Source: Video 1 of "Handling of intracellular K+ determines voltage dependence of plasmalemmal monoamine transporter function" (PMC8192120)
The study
The authors compare the plasma membrane transporters for dopamine (DAT), norepinephrine (NET) and serotonin (SERT) in HEK293 cells, recording substrate-induced currents and the fluorescence of a substrate dye, APP+, and testing how ions and membrane voltage affect transport.

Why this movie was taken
The main recordings use a photomultiplier, which has no spatial resolution, so camera imaging was added to see where the fluorescence signal comes from. A single HEK293 cell stably expressing human DAT is filmed by epifluorescence (x40 water-immersion objective, 435 nm excitation, one image every 250 ms). The only fluorophore is APP+ (shown in orange), which fluoresces weakly in water and more brightly in hydrophobic surroundings. 30 µM APP+ is applied in the bath for 15 s of real time and then removed; the video is accelerated, with application from about 2 s to 4 s of playback. Single panel; no scale bar or clock.

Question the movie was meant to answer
How does fluorescence in the cell and in the surrounding field change during and after APP+ application, and where is it located?

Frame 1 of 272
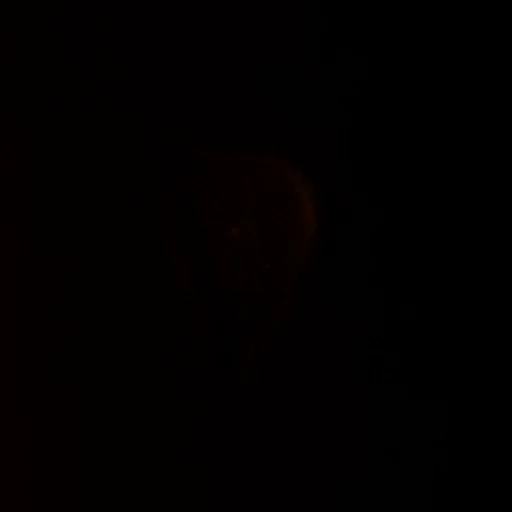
This HEK293 cell carries human DAT throughout its plasma membrane, and the experiment asks where a DAT substrate goes once it is offered. In other work, DAT couples inward substrate movement to the sodium gradient, with chloride as a co-substrate, and cycles between outward-facing and inward-facing states. APP+ is a permanently charged relative of the DAT substrate MPP+, so it should cross the membrane slowly without a carrier. Because it brightens in hydrophobic surroundings, it could light up when adsorbed to the cell surface, or after entry when it binds membranes inside; as a cation it may also be drawn into energised mitochondria. Imaging can separate these pools from dye free in the bath, which a photomultiplier cannot.

The cell is now at rest before APP+ arrives, and it is almost dark as recorded. Only strong brightening reveals its outline, a stronger band along one edge and a small spot inside, while the bath stays darker. This faint baseline is probably autofluorescence from flavins or lysosomal material, though a trace of earlier dye cannot be excluded; the one-sided band may simply be thicker cytoplasm. The blockiness comes from compression, so finer structure should not be read as organelles. Later gains can be judged against this low starting level.

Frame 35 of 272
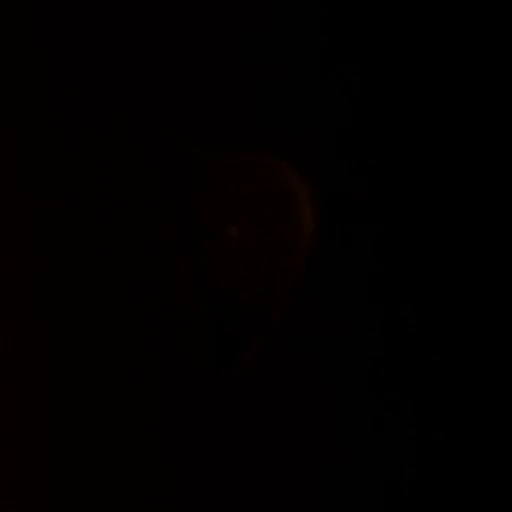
The cell stays at rest, with no sign that APP+ has reached it. Over what is probably about 8 s of real time, the stronger band along one edge and the main spot inside keep their places and roughly their brightness, and the surrounding bath stays dark. A second, much fainter spot beside the main one drifts slightly toward it. It is probably a small autofluorescent vesicle such as a lysosome or endosome, so even the resting interior is not quite still.

The steady edge shows that the resting fluorescence is neither building up nor visibly bleaching under the 435 nm light, so a later rise could not be put down to baseline drift. It argues against dye already leaking in from the bath, but it cannot separate autofluorescence from a small amount of dye retained earlier. DAT itself is invisible here: without substrate, the transporters probably sit mostly outward-facing, ready to bind APP+, with the inward sodium gradient (and, in other work, the membrane potential) available to drive uptake.

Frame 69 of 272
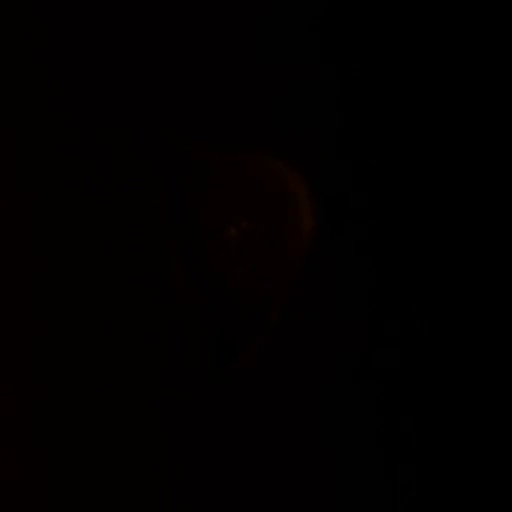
The cell still shows no response to APP+: neither its edge nor its interior rises overall, and the bath stays dark. If the accelerated video keeps one image per frame, this interval lasts about 8.5 s and ends near the nominal start of application. The dye has therefore probably not yet reached the cell in detectable amounts, and DAT transport cannot yet be judged.

The faint second spot becomes sharper and brighter and keeps creeping toward the main spot, closing about a third of the gap between them, while the main spot stays put. Whole-cell drift is therefore unlikely. It is probably an autofluorescent lysosome or endosome coming into focus while it moves along the cytoskeleton, though earlier retained dye is possible. With no wider brightening, this local change does not indicate APP+ uptake.

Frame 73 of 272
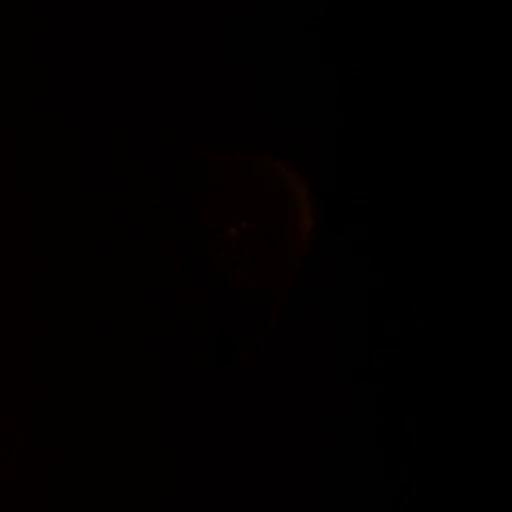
The cell is still at baseline, with no detectable APP+ at its surface, in its interior or in the bath. Over about 1 s, if each frame is one camera image, the brighter edge and the two internal spots keep their places and brightness. The small patches that come and go deeper in the cell are compression blocks and show no dye entry.

The second spot's earlier creep does not visibly continue, though 1 s is too short to tell a paused vesicle from a slow one. Even fast surface adsorption needs dye to be present, so the lack of any rise at the cell edge most simply means that the solution exchange has not yet delivered enough APP+. It therefore says nothing about how well DAT is working.

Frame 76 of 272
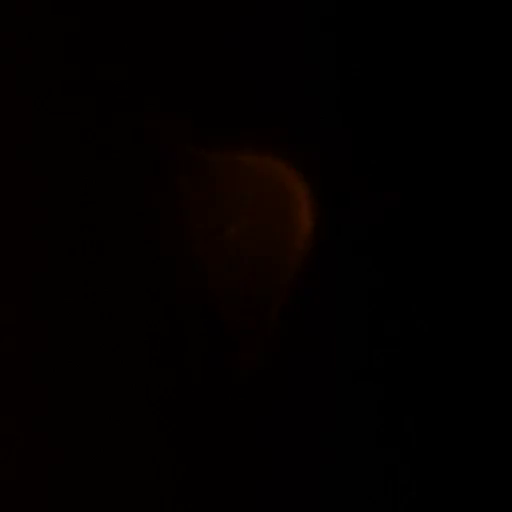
APP+ has now reached the cell, whose fluorescence jumps within one frame after three nearly identical ones (about 250 ms if each frame is one image, though compression may have sharpened the step). The rise is strongest along the already bright edge and extends around the adjoining rounded margin, while a weaker, diffuse signal appears across the cell body. The surrounding bath gains only a trace, as expected for a dye that is dim in water and brightens on meeting membrane.

DAT completes about 1.5 cycles per second in other work (PMC4692231), so this first step is probably dominated by APP+ binding at the plasma membrane, with transport just starting. Plain adsorption to lipid is unlikely to be the whole explanation: in the study's untransfected HEK293 cell the margin brightens only a few times more than the bath. Some of the dye may therefore sit on DAT itself, or just beneath the membrane after a first cycle. The diffuse signal does not prove entry, because epifluorescence also collects light from the membrane above and below the cytoplasm. The two internal spots do not brighten with the cell, and the second is lost in the haze, so they are probably not early dye stores.

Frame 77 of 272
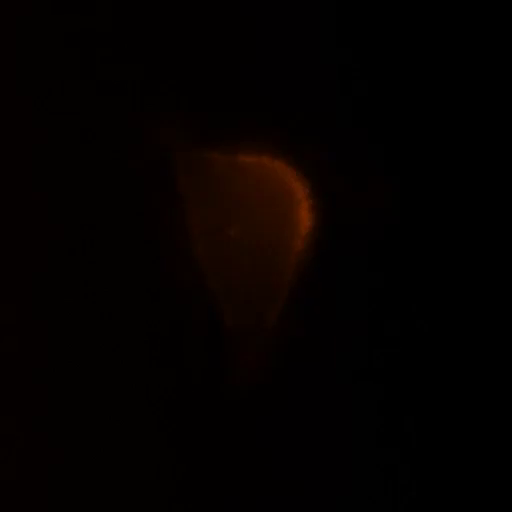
The cell is rapidly gaining more APP+: one frame later (about 250 ms at one image per frame) its rounded margin is bright enough to see without enhancement, and the sides running down to its tapered end show faintly. The jump in the previous frame was therefore the start of a steep climb rather than a complete binding step. The bath stays dark, so the gain belongs to the cell and is not free dye filling the field.

The signal is strongest at the rim and fades inward, as expected if APP+ is mainly on or in the plasma membrane, which is seen edge-on there. Local dye concentration is probably still rising as the solution exchanges, filling surface sites while the first DAT cycles carry some APP+ inside. The rounded side was already brightest at rest, so cell thickness or focus may explain its lead, though earlier dye arrival or denser DAT there is possible. The internal spot barely changes, and no organelle is yet visibly collecting dye.

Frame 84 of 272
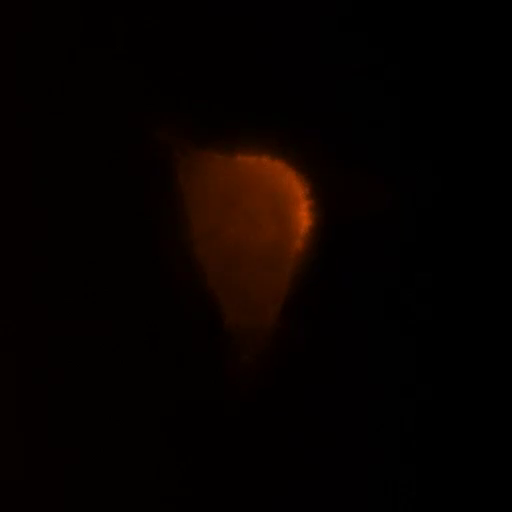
The cell keeps gaining APP+, and the gain is now spreading from its rim into the whole cell body. Over about 1.75 s (at one image per frame) the rounded margin brightens further, but the interior, almost dark before, gains proportionally more and now glows down toward the tapered end. If dye were only filling surface sites, rim and centre should rise roughly together, so the catching-up centre suggests that DAT is now carrying APP+ inside, where it brightens on binding internal membranes. Slower dye access to the membrane beneath the cell, or nonlinear display, could also contribute.

The glow is still mostly diffuse, with only faint unevenness and no distinct mitochondria-like pattern. The resting spot disappears into it, so that spot is not concentrating dye faster than its surroundings. The bath stays dark even with APP+ present, which places nearly all the detected signal with the cell. The rise has not clearly levelled off.

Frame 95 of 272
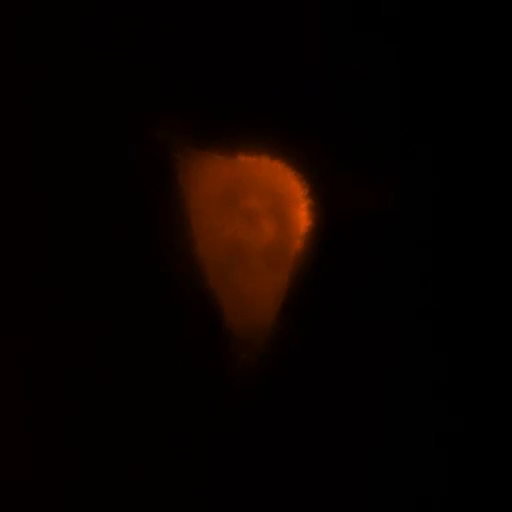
DAT is now loading the cell interior with APP+, while the surface signal slows. Over about 2.75 s (at one image per frame), the brightest rim gains about a fifth, but the cytoplasm brightens by about 70%, down into the tapered end. The rim is still well below the display maximum, so its slowing is not clipping. Surface binding alone should slow together at rim and centre, so this divergence strengthens the case for carrier-driven entry.

APP+ is also no longer evenly spread inside. Brighter patches emerge around a small dark area in the rounded part of the cell, then sharpen without moving, bordered by a dimmer zone before the rim. Because they persist, they are not compression flicker. The dye is probably binding internal structures, such as perinuclear mitochondria drawing in the cation, or nucleoli if the dimmer surround is the nucleus; the blur cannot decide. The bath remains dark, and interior gain has not visibly levelled off.

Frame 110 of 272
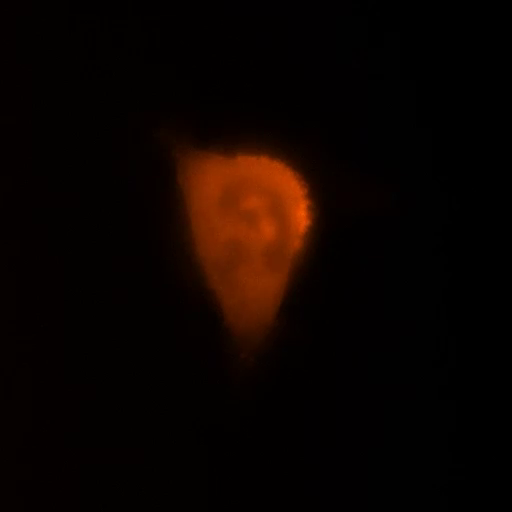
DAT keeps loading the cell with APP+. Over about 3.75 s (at one image per frame), the cytoplasm brightens by nearly half from the rounded end to the taper, while the brightest part of the rim gains only about 8%. That rim is still below the display maximum, so its surface sites really are close to filled. The rim-to-centre contrast shrinks, and most new signal now comes from dye inside the cell. The interior shows no plateau, consistent with carriers still cycling and internal binding sites still filling.

The internal pattern now favours nucleoli over perinuclear mitochondria. Two bright patches strengthen in place within a dimmer, roughly rounded zone that stands out as the surrounding cytoplasm fills. That zone is probably the nucleus, poor in membranes that brighten APP+, and the patches could be RNA-rich nucleoli binding the cation. Overlapping mitochondria or membrane folds remain possible in this blurred view, and the dim areas nearer the taper could be vacuoles or nuclear margin. The bath stays dark, so free dye still adds little signal.

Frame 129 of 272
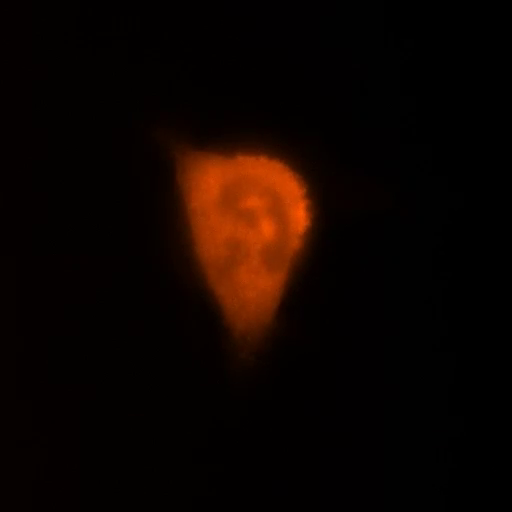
DAT probably keeps importing APP+, about 13 s after the dye arrived (at one image per frame). Over this 4.75 s interval the cytoplasm brightens progressively by over a third, down into the taper, with no plateau or sudden step, though a little more slowly than before. The brightest stretch of rim gains only about 2% without being clipped, as expected if surface sites are nearly full. A continued rise long after the fast surface phase fits repeated carrier cycles. Passive entry is unlikely to supply much of it: the study's untransfected HEK293 cell brightens only a few times more than its bath, and in other work HEK293 cells without DAT take up little APP+ (PMC8203837). Binding to internal membranes probably keeps free APP+ low, limiting its return through DAT.

The cytoplasm is also becoming slightly mottled beside the nucleus-like zone and toward the taper, perhaps as mitochondria or other membranes collect dye, although compression adds texture. The two presumed nucleoli intensify in place. The dim arc around them and the two dim areas nearer the taper brighten too, but still lag; together they may outline a larger nucleus than I suggested, rather than separate vacuoles. The bath remains dark.

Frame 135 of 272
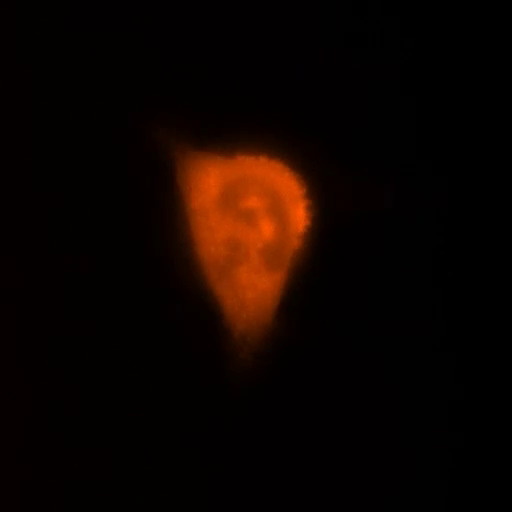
DAT is probably still adding APP+ to the cell, in small steps over this 1.5 s (at one image per frame). The cytoplasm beside the nucleus-like zone, the taper and the two presumed nucleoli all brighten by a further 4 to 7%, while the brightest rim stays flat. The rim is essentially unclipped, so its surface pool has probably reached balance with the dye outside. The interior gain is only slightly slower than before, so neither the carriers nor the internal binding sites have clearly reached a limit.

The dim areas stay in place and still lag behind the cytoplasm, so APP+ remains unevenly partitioned inside. Fine speckles in the cytoplasm flicker too much to be called mitochondria.

About 14.75 s have passed since the dye arrived, so the 15 s application should be ending, yet the rim shows no drop that would signal washout. Removal will be a useful test: loosely adsorbed surface dye should leave quickly, whereas imported dye bound inside should persist.

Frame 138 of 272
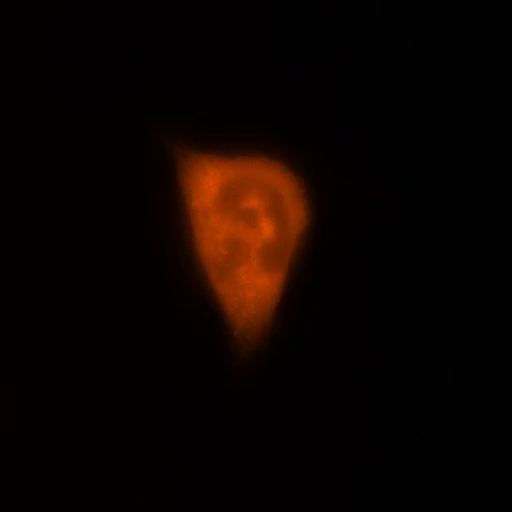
The cell is now losing its surface-bound APP+ as washout begins, about 15 s after the dye arrived (at one image per frame). The faint trace of free dye in the bath disappears within one frame, and the cell's drop starts then and deepens over about 0.75 s. It is greatest at the rounded rim, which loses half its signal and is now dimmer than much of the cytoplasm. The ragged fringe around that rim vanishes too, leaving a smooth outline. Such speed fits dye leaving the membrane as the bath exchanges; a carrier cycling about once a second could hardly export so much, and bleaching should not single out the rim. In the fringe, thin projections could also lose imported dye to the cell body by diffusion.

The cytoplasm beside the nucleus-like zone loses under 10% and the taper about 5%, so most of their dye is retained inside, which strengthens the case for uptake. Without external APP+, inward transport should now be stopping.

The nucleus-like zone darkens by about a fifth and stands out more sharply, probably because membrane above and below had veiled it. The presumed nucleoli fall by about the same absolute amount, as expected for the same veil lifting from both. Some of the interior brightening I credited to imported dye was therefore surface signal.

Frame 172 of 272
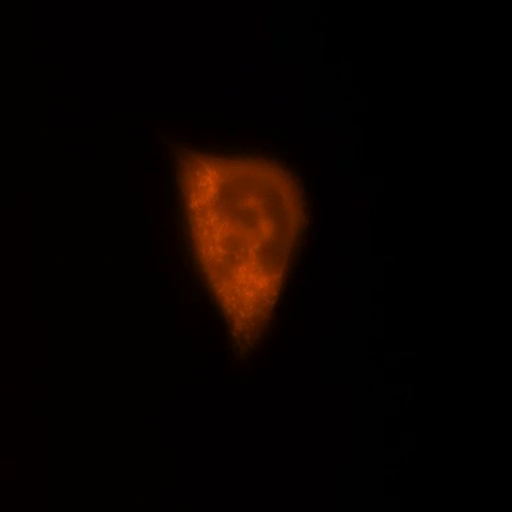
The cell keeps about three quarters of its APP+ over the 8.5 s after surface washout (at one image per frame), but the loss is uneven and changes where the dye is seen. The rim's signal halves again, at first quickly and then slowly, and the nucleus-like zone loses about 30%. The cytoplasm beside that zone loses only about 12% and the taper 5%, and its remaining dye appears in grains that sharpen progressively. Unlike the earlier flickering speckles, this texture persists, so it is probably real organelles.

Mitochondria are the likeliest candidates: their negative interior would hold the cation, and in other work a fluorescent MPP+ relative concentrates in mitochondria unless their potential is collapsed (PMC6107127). Lysosomes or other membranes remain possible. The grains stand out because the haze between them fades; they do not themselves brighten, so transfer of dye into them is not shown.

The presumed nucleoli fade by the same fraction as the nucleus around them, which fits structures inside the nucleus that bind dye loosely and follow its free level. Bleaching or some outward transport through DAT could add to the diffuse loss, but uniform bleaching would not spare the grains.

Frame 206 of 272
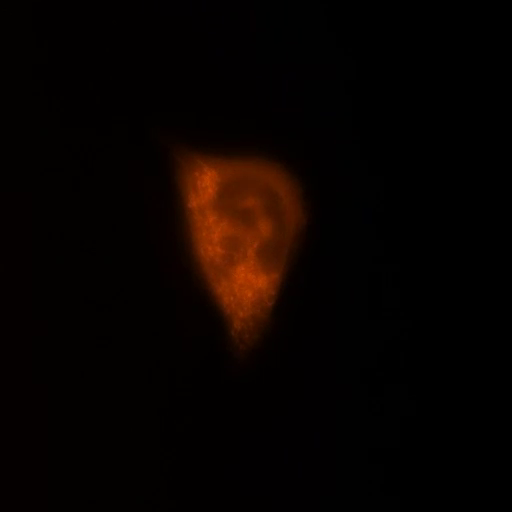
The cell still holds its APP+ about 17 s after washout began (at one image per frame), while the loosely held part drains slowly. Over this 8.5 s, the rounded rim, nucleus-like zone and presumed nucleoli continue to dim gradually, with no second fast drop. The grainy cytoplasm beside that zone and toward the taper keeps nearly all its brightness. The fast surface phase therefore seems over, leaving imported dye as most of the signal.

The grains stay clustered in the same regions, and some now look like short threads, which slightly favours mitochondria over round lysosomes, though blur and compression limit this. Mitochondria could hold APP+ by their negative interior and by membrane binding, keeping little free in the cytosol for DAT to export. The inward sodium gradient should also disfavour outward transport.

The slow diffuse loss could reflect transfer into the grains, but they do not clearly brighten, so bleaching, slow export or desorption of residual surface dye may contribute.

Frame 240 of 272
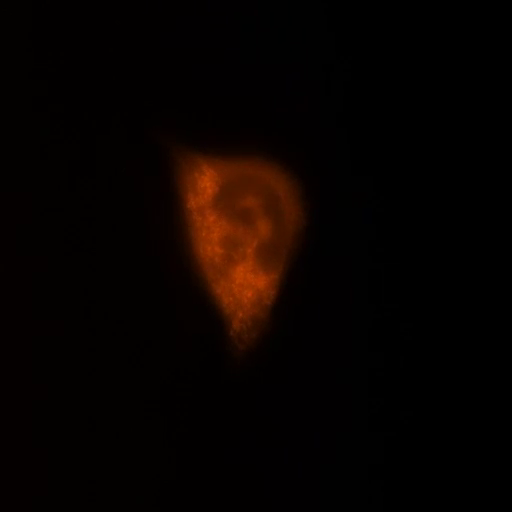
The cell is holding its imported APP+ in a nearly stable distribution, about 25 s after washout began (at one image per frame). Over this 8.5 s, the rounded rim, nucleus-like zone and presumed nucleoli dim only slightly further, while the grainy cytoplasm beside that zone and in the taper stays about as bright. Most of the easily released dye has therefore probably already left the surface or been redistributed inside.

The lasting contrast between grains and nucleus suggests that little APP+ is free in the cytosol, leaving DAT little substrate to carry out. Mitochondrial trapping remains the likeliest explanation: the clusters stay in place while fine grains and short threads within them shift subtly, as small organelles might, though focus and compression could mimic this. A mitochondrial marker or collapse of the mitochondrial potential would be needed to confirm it. Bleaching could still contribute to the slow diffuse fade, but has not visibly depleted the grains. The bath remains dark.

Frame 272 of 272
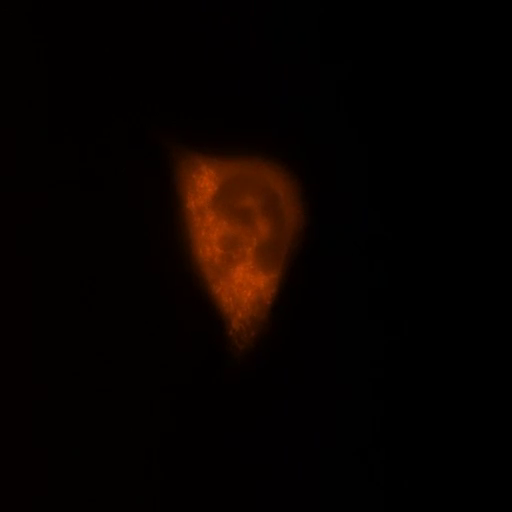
The cell ends the recording holding about half of its peak APP+ signal, and about 70% of what remained once the surface dye had left, some 33.5 s after washout began (at one image per frame). Over these last 8 s, the rounded rim, nucleus-like zone and presumed nucleoli fade only marginally. The grainy cytoplasm beside that zone and in the taper stays brightest but now seems to dim slightly too. This small shared loss fits mild bleaching or slow leakage better than continued transfer into the grains.

The grains shift subtly within fixed clusters, so mitochondria remain the likeliest store, still unproven. With bound dye scarcely available to DAT, and the sodium gradient favouring inward transport, little export would be expected.

Across the movie, APP+ first lit the cell surface, then accumulated inside; washout removed most of the rim signal in little more than a second and left the internal pool. The bath gained only a trace, so a photomultiplier would record mainly cell-associated dye, with surface binding and uptake mixed. The study's untransfected HEK293 cell brightens only a few times more than its bath, against a couple of hundred times here, so the accumulation very probably depends on DAT; a DAT blocker on this same cell would settle it.

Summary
DAT normally uses the sodium gradient to carry substrate inward. Here APP+ reports both its binding and its entry, because it brightens on meeting membranes. Times assume one image per frame; the 60 frames between the rise and the drop match the 15 s application. The cell stayed near-dark for about 19 s. APP+ then reached it (frame 76), lighting the rounded margin most strongly, probably as dye bound at the plasma membrane. Over the next 15 s the rim's gain slowed to almost nothing, without clipping, while the cell body kept brightening, as expected if DAT was importing dye that then bound inside. A nucleus-like zone stayed dimmer, around two brighter presumed nucleoli.

At about 34 s (frames 135 to 140) the rim lost about 60% of its signal in little more than a second, as washout removed surface dye. The cytoplasm kept about 75 to 85% of its peak to the end, at about 68 s. The nucleus-like zone and presumed nucleoli faded together to a little under half, while cytoplasmic grains, probably mitochondria, held most of their dye. This retention suggests that little free APP+ was available for export.

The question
Fluorescence belongs almost entirely to the cell. The bath gains only a trace during APP+, under 1% of the cell's gain, and loses it within a frame at washout. The cell surface brightens fastest (frames 76 and 77), then the interior (frames 84 to 129). Surface signal drops quickly at washout (frame 138), while intracellular signal persists, increasingly visible as cytoplasmic grains (frames 172 to 272). A photomultiplier would therefore record surface binding and uptake together during application, and mostly retained dye afterwards. Out-of-focus membrane light prevents a clean separation of the pools.

The study's other movies help with cause. An untransfected HEK293 cell gained only a few times more signal than its bath, against a couple of hundred times here, so both the rim and the interior signal very probably depend on DAT. A second DAT cell loaded smoothly and lost only about 4% in the first second of washout, so a large fast surface pool is not seen in every DAT cell. One cell of each kind, without a DAT inhibitor, still falls short of proof.

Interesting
1. Cytoplasmic grains and short threads retain APP+ while diffuse signal fades (frames 172 to 272). Mitochondria may trap the cation through their negative interior, as they do for a fluorescent MPP+ relative (PMC6107127); moderately confident, and the second DAT cell shows clearer threads. The grains here stand out because haze fades, not because they brighten. Test with a far-red mitochondrial marker, a lysosomal marker, and FCCP (which collapses the mitochondrial potential) added after loading.

2. Two patches inside the nucleus-like zone brighten during loading and fade after washout by the same fraction as that zone, unlike the grains. They may be nucleoli binding APP+ reversibly to RNA, which would mean that free dye reaches the nucleus; moderate confidence, since overlying cytoplasm could still mimic them. Test with confocal sections, a nucleolar marker and RNase on fixed, permeabilised cells.

3. The rounded margin has the strongest surface signal and a ragged fringe during application (frame 110), which smooths by frame 138. In other work DAT is enriched in filopodia, including those of HEK293 cells (PMC5511133), so fine projections there could carry extra DAT or extra membrane; low confidence, since thickness, focus or flow direction could also explain it. Test with a membrane dye, tagged DAT, reversed flow and a DAT inhibitor.

